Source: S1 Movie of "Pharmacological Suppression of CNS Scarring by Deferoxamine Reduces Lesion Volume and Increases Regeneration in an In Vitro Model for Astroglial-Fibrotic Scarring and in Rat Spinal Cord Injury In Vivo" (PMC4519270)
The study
The authors use a culture-dish model of scarring in the injured central nervous system. Meningeal fibroblasts and cortical astrocytes from newborn Wistar rats are plated as separate droplets on coated glass coverslips and grown for about 10 to 14 days until the two layers touch. The growth factor TGF-β1 (10 ng/ml) is then added. The paper also tests candidate scar-reducing drugs; none is mentioned for this movie.

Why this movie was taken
To follow the living cells early after TGF-β1. Fibroblasts are on the left, astrocytes on the right. It is transmitted light (it looks like phase contrast); no fluorescent marker is described, and the paper gives no meaning to the bluish and reddish vertical bands. One image every 10 min for 8 h, at 37°C. The caption says filming began 10 h after TGF-β1; other parts of the paper imply 6 or 8 h. No clock or scale bar is visible in the frames.

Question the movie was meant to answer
How do the cells and the cell layers behave during the first hours after TGF-β1, and do individual cells migrate?

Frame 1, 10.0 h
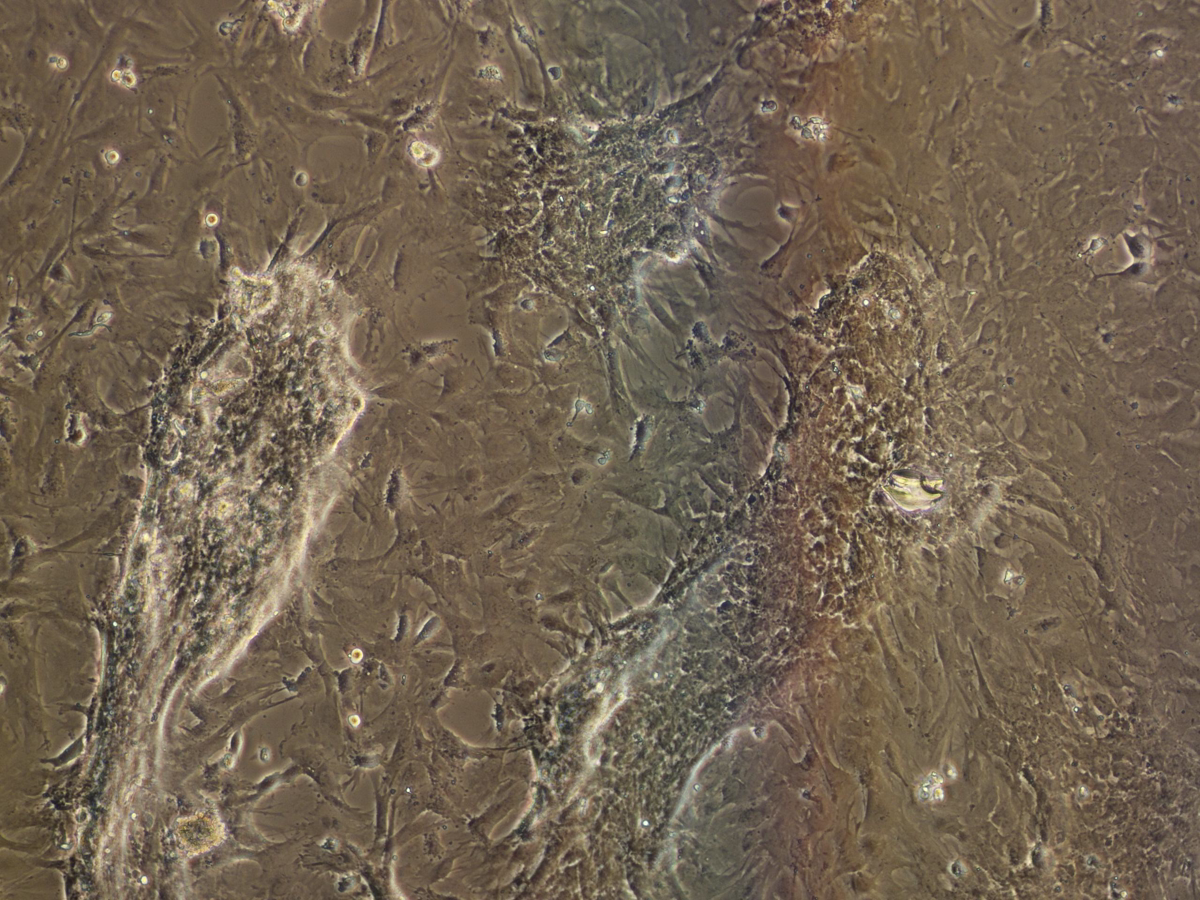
The culture rebuilds two partners of a CNS scar: meningeal fibroblasts, which invade wounds and lay down collagen-rich matrix, and astrocytes, which normally form a limiting border against them. TGF-β1, released after injury, is known to act through Smad and other pathways to raise matrix production, adhesion and actomyosin contractility, and in fibroblasts to promote a myofibroblast-like state. The movie asks whether the layers reorganise because single cells migrate or because connected cells pull together as sheets.

About 10 h into treatment by the caption, the tissue is already uneven. On the fibroblast side, thin, spread cells with small bare patches between them surround a thick, crowded mass, whose height and density scatter light and give it bright margins. Its tapering, aligned strands and the processes radiating from its tip suggest that it is under tension and anchored to its neighbours. Near the junction, a lower mass and a junction mass form one continuous band, and a dark cord ties an upper mass to dense tissue on the border, so pulling on one could load another. Without markers, they could be fibroblasts, astrocytes or both. Farther into the astrocyte territory, the layer is flatter and more continuous, apart from one crowded patch and a few rounded cells or debris.

The masses probably reflect early contraction, but with no pre-treatment frame, crowding during the long culture could also explain them: very dense fibroblast sheets can peel and contract without added TGF-β1 (PMC13274700). One frame cannot show movement.

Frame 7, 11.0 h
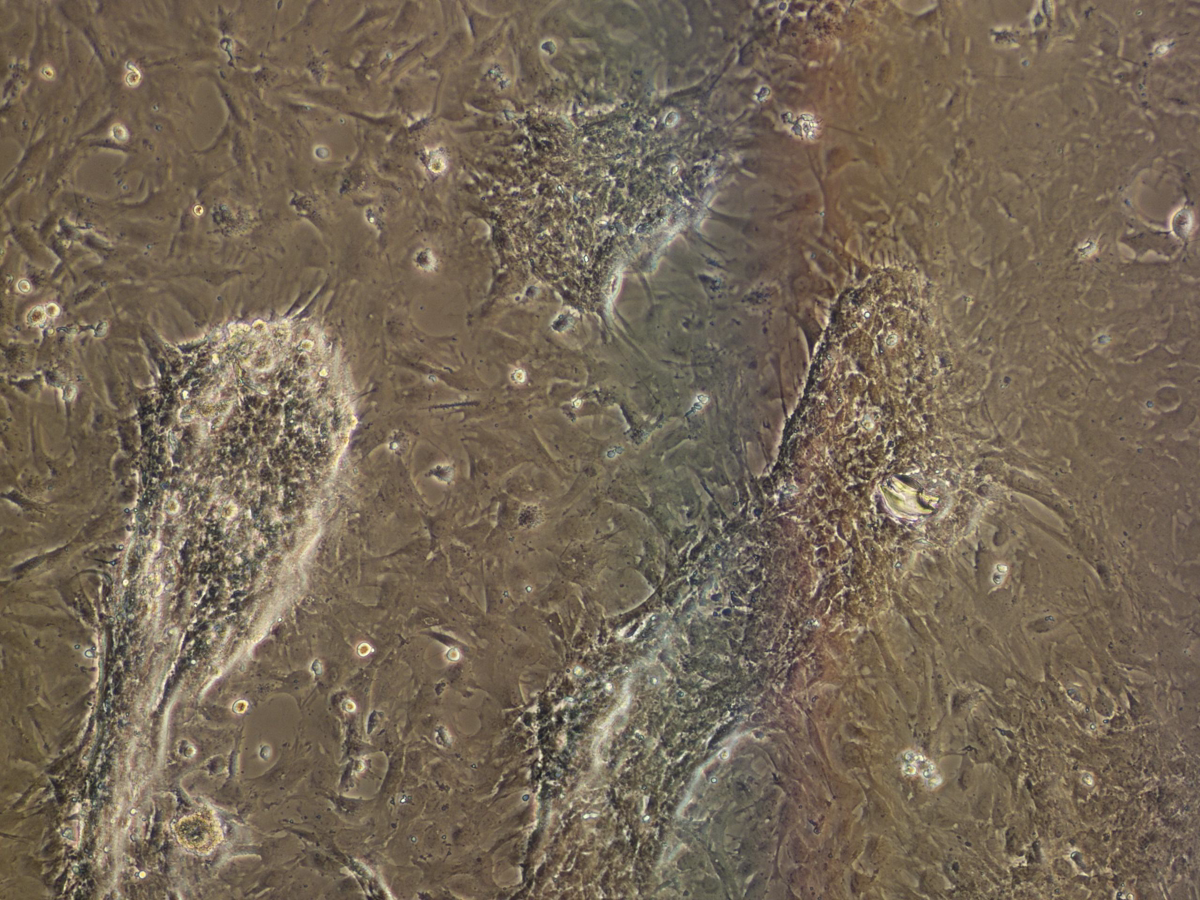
The dense fibroblast mass is under tension, and part of it gives way. For about 40 min its tip holds nearly still, drawn out toward the neighbouring cells. Then, within a single 10-min step near 10.8 h, the tip snaps back and rounds off, leaving short, straight processes pointing to where it had been, while the stalk stays in place. A slow hold followed by an abrupt recoil suggests that actomyosin tension outlasted some of the tip's adhesions to cells or matrix. The straight processes are probably retraction fibres or remaining tethers. Migrating cells would be expected to move the edge more gradually.

Closer to the astrocytes, the upper mass also reshapes: its margin facing the junction becomes straighter and more compact, probably by similar pulling. The spread fibroblasts around the masses change shape and a few rounded cells appear, but none clearly travels far. The recoil strengthens the contraction reading, though without an untreated control it cannot be attributed to TGF-β1.

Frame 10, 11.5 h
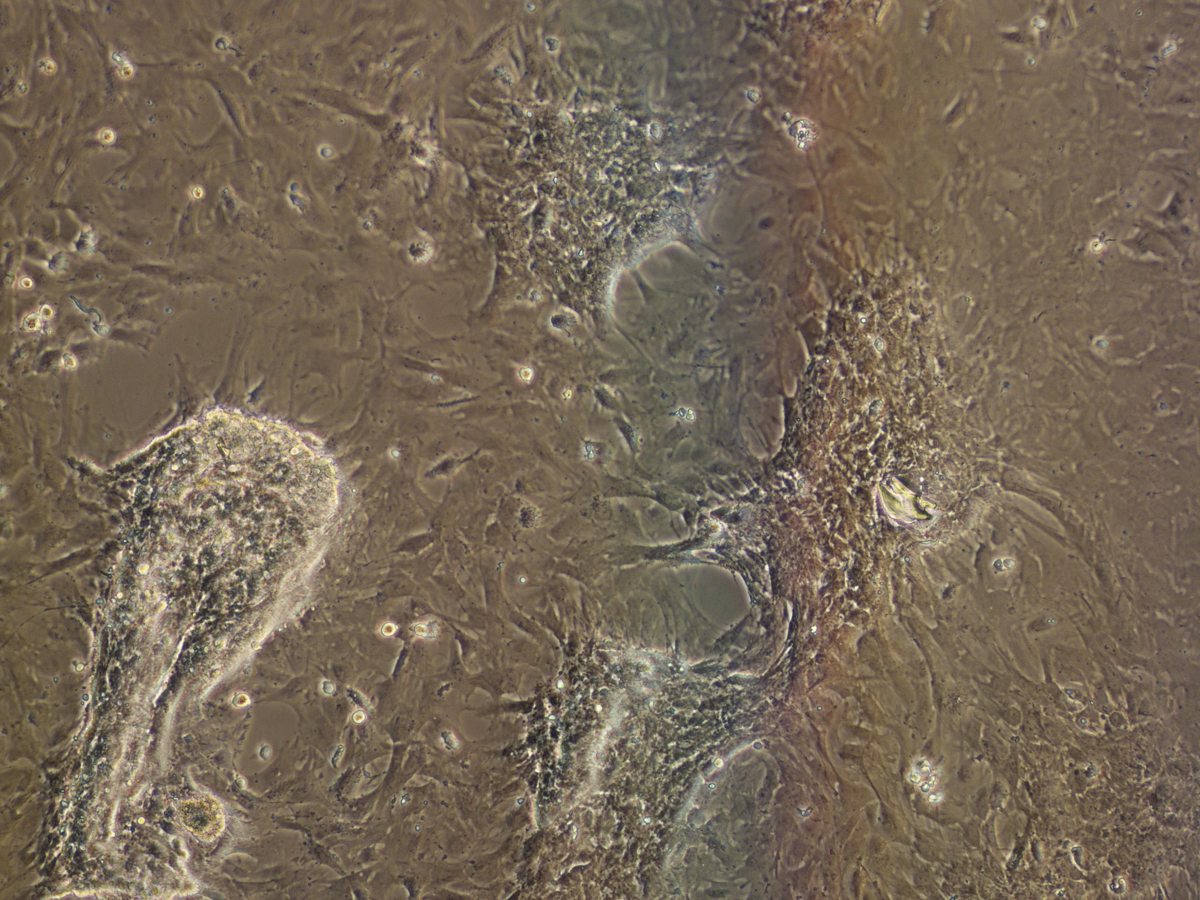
The connected tissue keeps pulling itself off its anchorage, and the failure now spreads to the junction. The dense fibroblast mass recoils a second time, almost all within the step to 11.2 h. It then only rounds up slowly while one side stays tethered. Where its tip had been lies a largely cell-free strip crossed by faint straight fibres, so the cells seem to have been carried back together with the mass, held by cell-cell contacts or shared matrix. In the same step, the upper mass loses the cord that tied it to dense tissue on the border, and that side flattens. Its junction-facing margin bends more gradually into a concave arch above thin, flattened cells.

In the step to 11.5 h, two more anchors fail together. The large mass's stalk base pulls up as a bright transverse edge, so this mass is now releasing at both ends. At the same time, the band linking the lower mass to the junction mass tears. Smooth-edged gaps open, and the surviving strands bow around them, as expected when loaded tissue stays pinned at a few points. The two failures may share a load or merely coincide.

Repeated slip-and-hold fits contractility exceeding local adhesion, though weakened adhesion or matrix breakdown could contribute. The flatter astrocyte layer stays largely intact, and no single cell clearly travels far.

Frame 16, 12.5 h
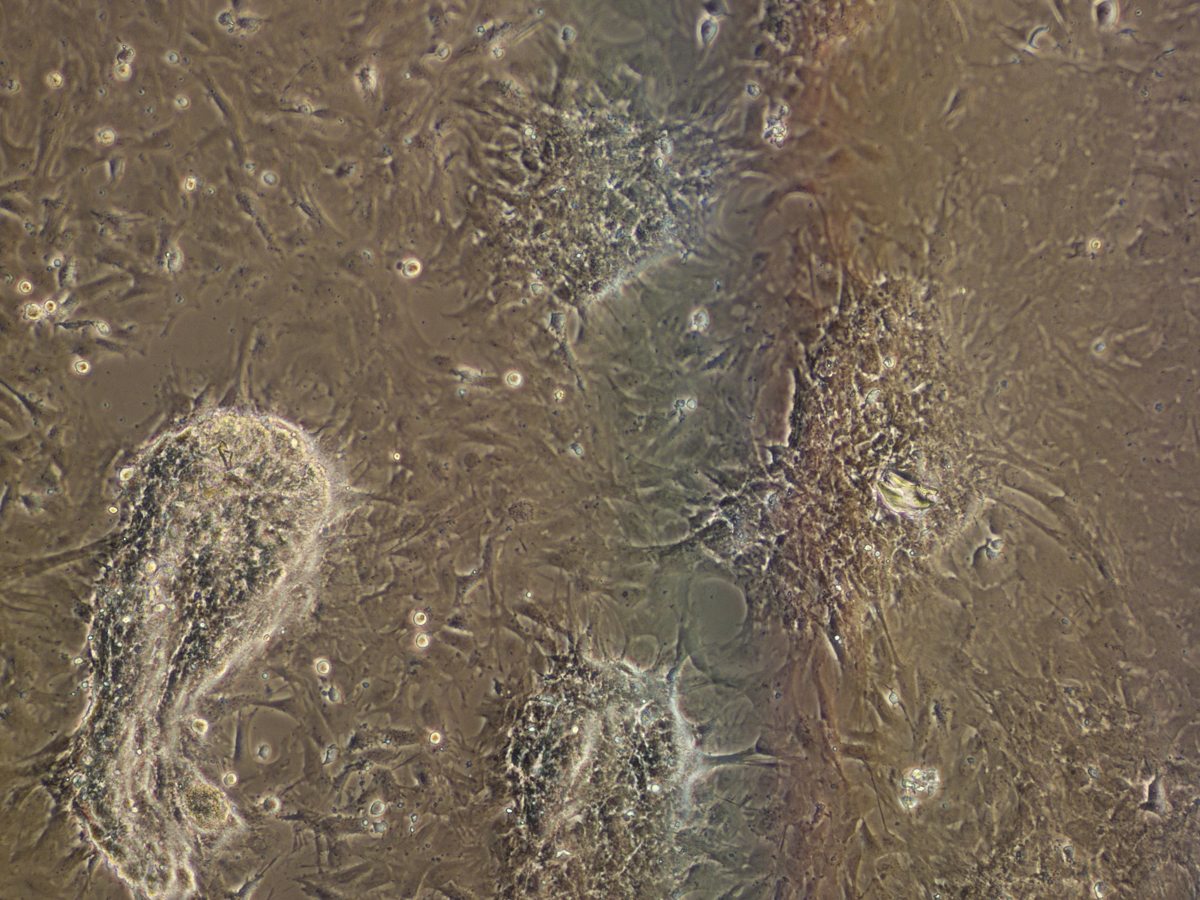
The tear at the junction becomes complete, and the released tissue draws back toward both sides. The lower mass's link to the junction mass narrows to a neck by 11.7 h and has parted by 11.8 h. The mass recoils, leaving straight tethers that still point toward the junction, then rounds up only slowly. The junction mass also loses its trailing lower strands and ends in short points. Recoil of both ends implies that they had shared a load through cell contacts or matrix.

Elsewhere, the upper mass's arch flattens by 12.3 h as its trailing limb pulls in. The large fibroblast mass keeps the pointed corner on its side away from the junction until 12.2 h, then draws it in by 12.5 h, although a long cord just below still joins that side to neighbouring cells. Its stalk base, already free, draws farther upward and tapers.

Thin, spread cells are visible where parts of the masses withdrew. Thick tissue may be peeling off a thin underlayer, although cells could also be spreading into the space, and one smooth, apparently bare gap persists where the bridge tore. The astrocyte layer beyond stays largely continuous.

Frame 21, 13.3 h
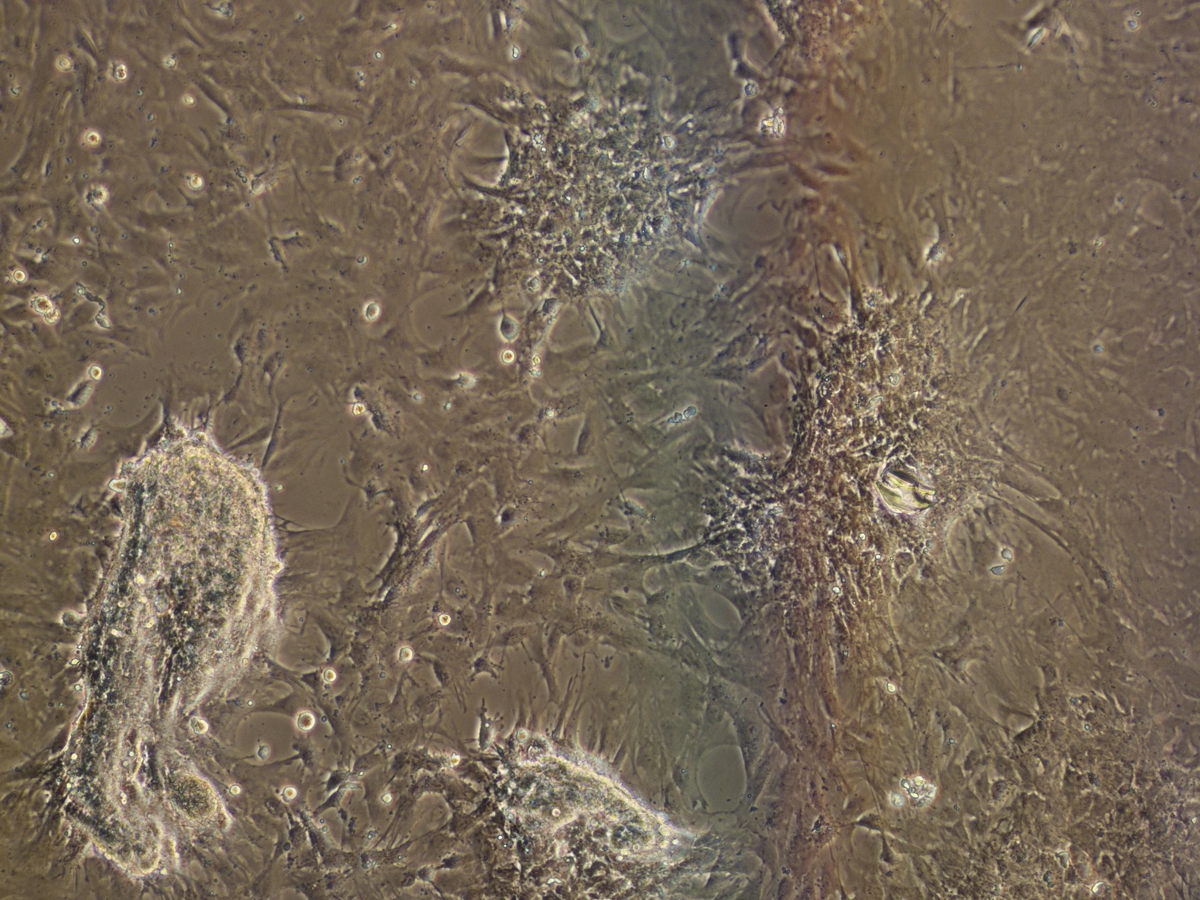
Tension now releases in separate masses at different times, and the thin layer between them begins to open too. The lower mass first loses its junction-facing tethers, by 12.7 h. Its upper edge then drops away from the fibroblast layer within one step, perhaps because fewer anchors carry the load. Parallel straight processes remain pointing to its former edge, and it then settles only slowly.

The large fibroblast mass loses the long cord on its side away from the junction by about 13.0 h but otherwise holds until 13.2 h, while a rounded gap grows in the cells beside its tip from about 12.8 h. In the last step, its junction-facing side snaps inward while the opposite side barely moves. The neighbouring cells had begun to line up along the gap's rim before the snap. Afterwards they span its far edge as a longer, thicker strand, probably because they had shared the mass's load.

Smooth-edged gaps also open around the upper mass, so the thin layer is probably not a passive underlayer. Local adhesion failure under shared tension fits better than migration; the outer astrocyte layer remains largely continuous.

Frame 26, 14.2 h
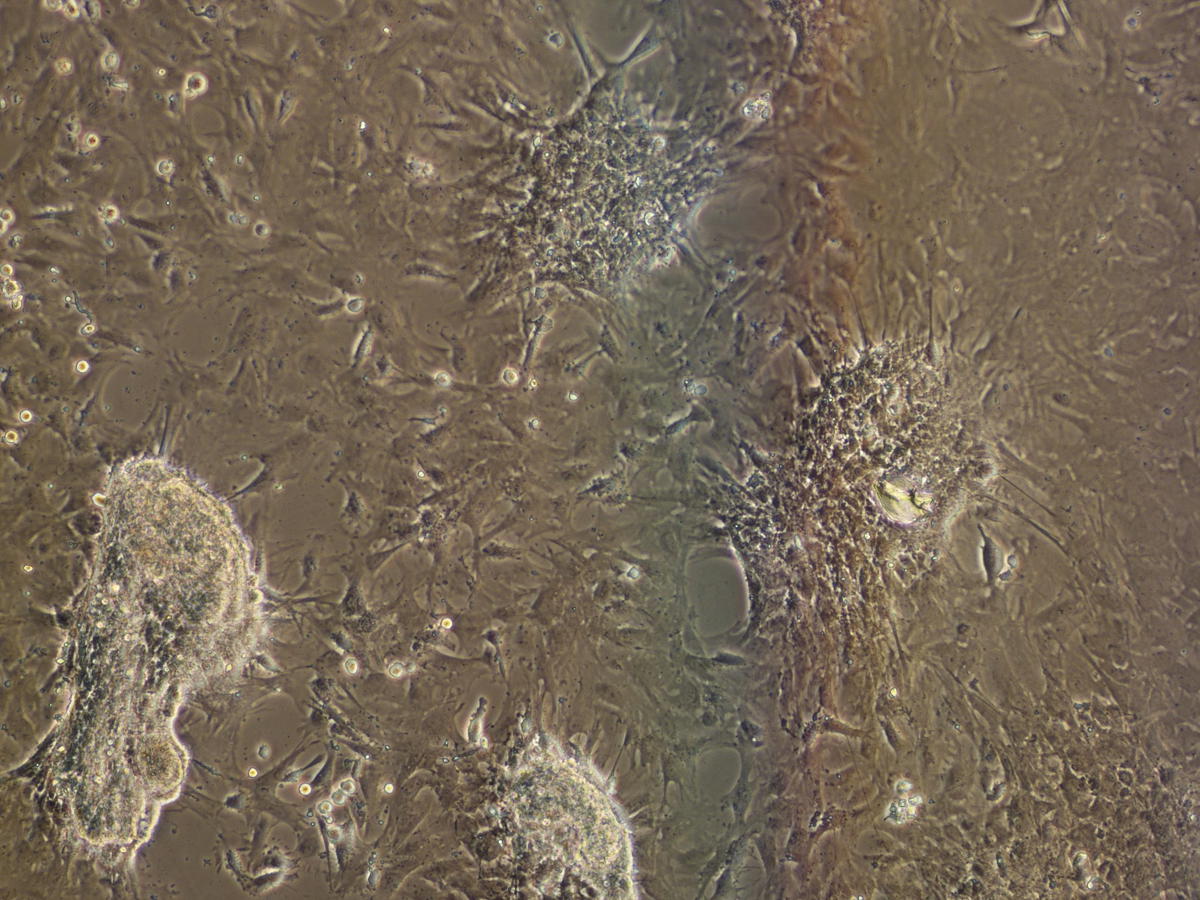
The masses keep slipping at separate anchor points, but the thin fibroblast layer now relaxes and rearranges as well. In the step to 13.5 h, the junction mass loses the dark cord that had held its fibroblast-facing corner. The corner pulls in, and the gap beside it enlarges at once, then holds. The mass's upper end instead draws in gradually, so one mass can slip at one anchor while creeping at another.

The lower mass stays drawn to a point toward the junction until 14.0 h, then its tip snaps back and it rounds into a dome. In the same step, the lower lobe of the large fibroblast mass pulls in, exposing nearly bare substrate. The two slips could share a load through the layer, or merely coincide. The upper mass's side gap fills as another opens at its top between taut strands, so gaps need not be permanent.

The aligned fibroblast strand persists until about 13.7 h, then loosens into separately spread cells, probably because its load has gone. Those cells reshape and shift locally, so some individual motility is plausible, but none visibly carries the masses.

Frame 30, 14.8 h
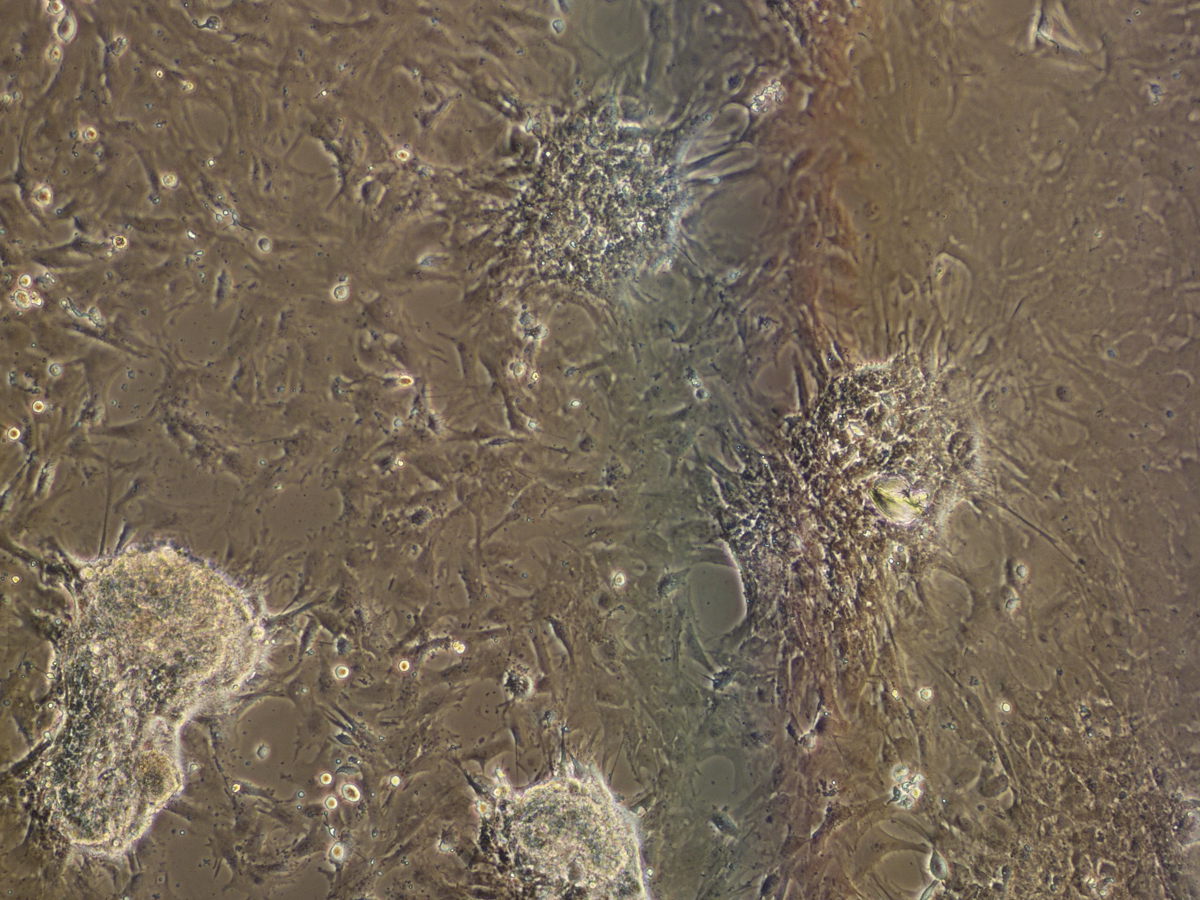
The large fibroblast mass loses its far-end anchors in stages, while its other attachments still hold. Its upper end holds until about 14.3 h, yields slightly, then draws down toward the stalk in two steps after 14.5 h, the last being the largest. The stalk and lower lobe barely move and processes still pin the junction-facing side, so the mass ends up shorter and broader. Releasing one anchor probably loads the next, giving this accelerating slip.

Flattened cell outlines already lie over part of the space vacated in the last step, beside smoother patches. Ten minutes seems short for cells to spread in, so there at least thick tissue probably peels off an existing thin layer.

The upper mass sheds its taut top strands one after another, keeping a single thin one at 14.5 h and none by 14.7 h; its junction-facing edge then draws back, leaving a fan of strands around elongated gaps. The lower mass drops again in the last step. A rounded gap also opens at the lower junction on the astrocyte side, so that layer is not wholly spared, though farther out it stays continuous.

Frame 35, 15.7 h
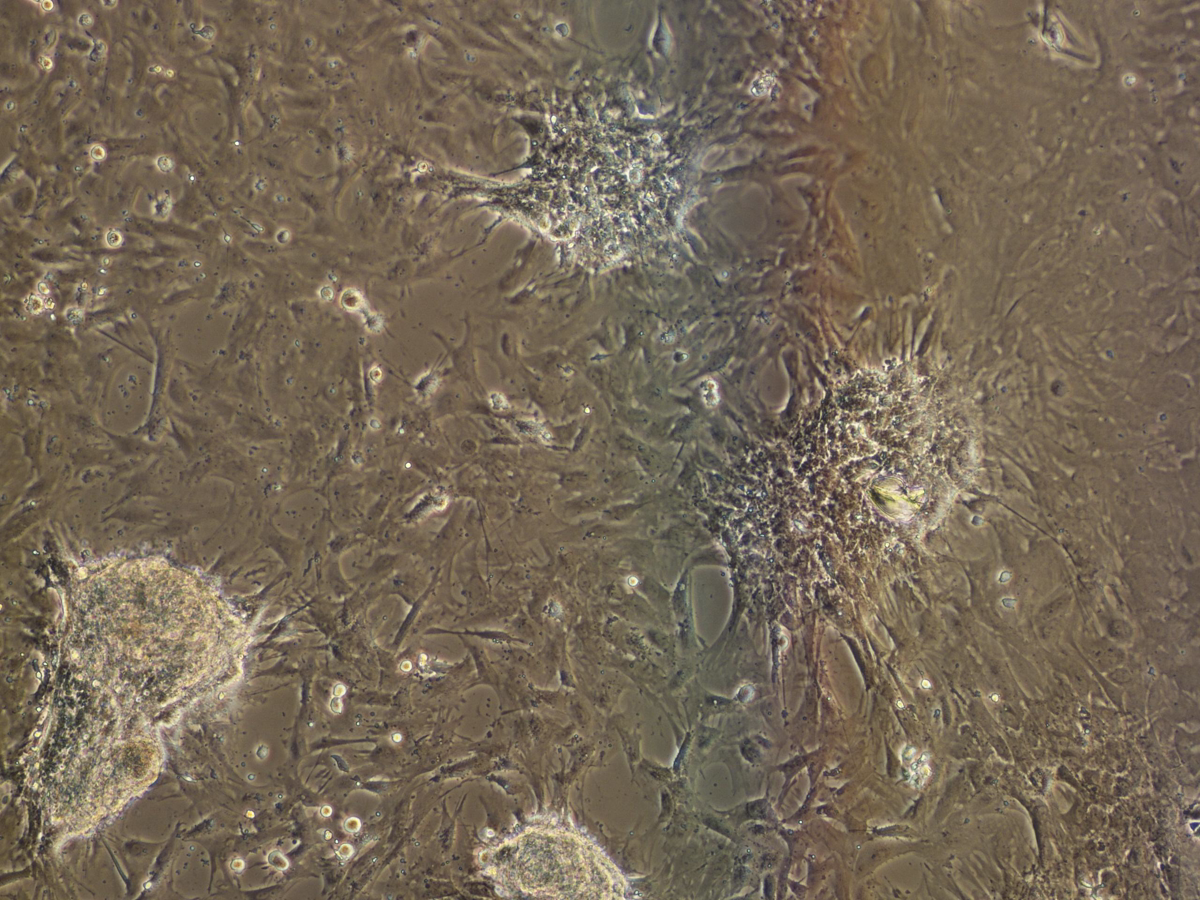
The upper mass now tears free of the fibroblast layer, so its main release shifts away from the junction-facing edge. Its broad, diffuse fibroblast-side margin narrows from about 15.2 h, and by 15.3 h smooth concave edges bow inward around one surviving bundle of strands. That bundle holds to the end, probably carrying load that many contacts had shared. Beneath it the substrate looks nearly cell-free, so here the mass probably took the thin layer with it; my idea of peeling from an existing underlayer does not hold everywhere.

The lower mass creeps downward, so that only its upper dome stays in view, then drops and narrows in the last step, another slow hold followed by a slip. The junction mass instead shortens more steadily, its lower strands parting around elongated gaps. The upper body of the large fibroblast mass shifts only slightly, still held by junction-facing processes, but its lower lobe pulls in and narrows in the step to 15.5 h.

Between the masses, fibroblasts elongate, round or change neighbours over roughly a cell length. This supports local motility, but none visibly tows a mass.

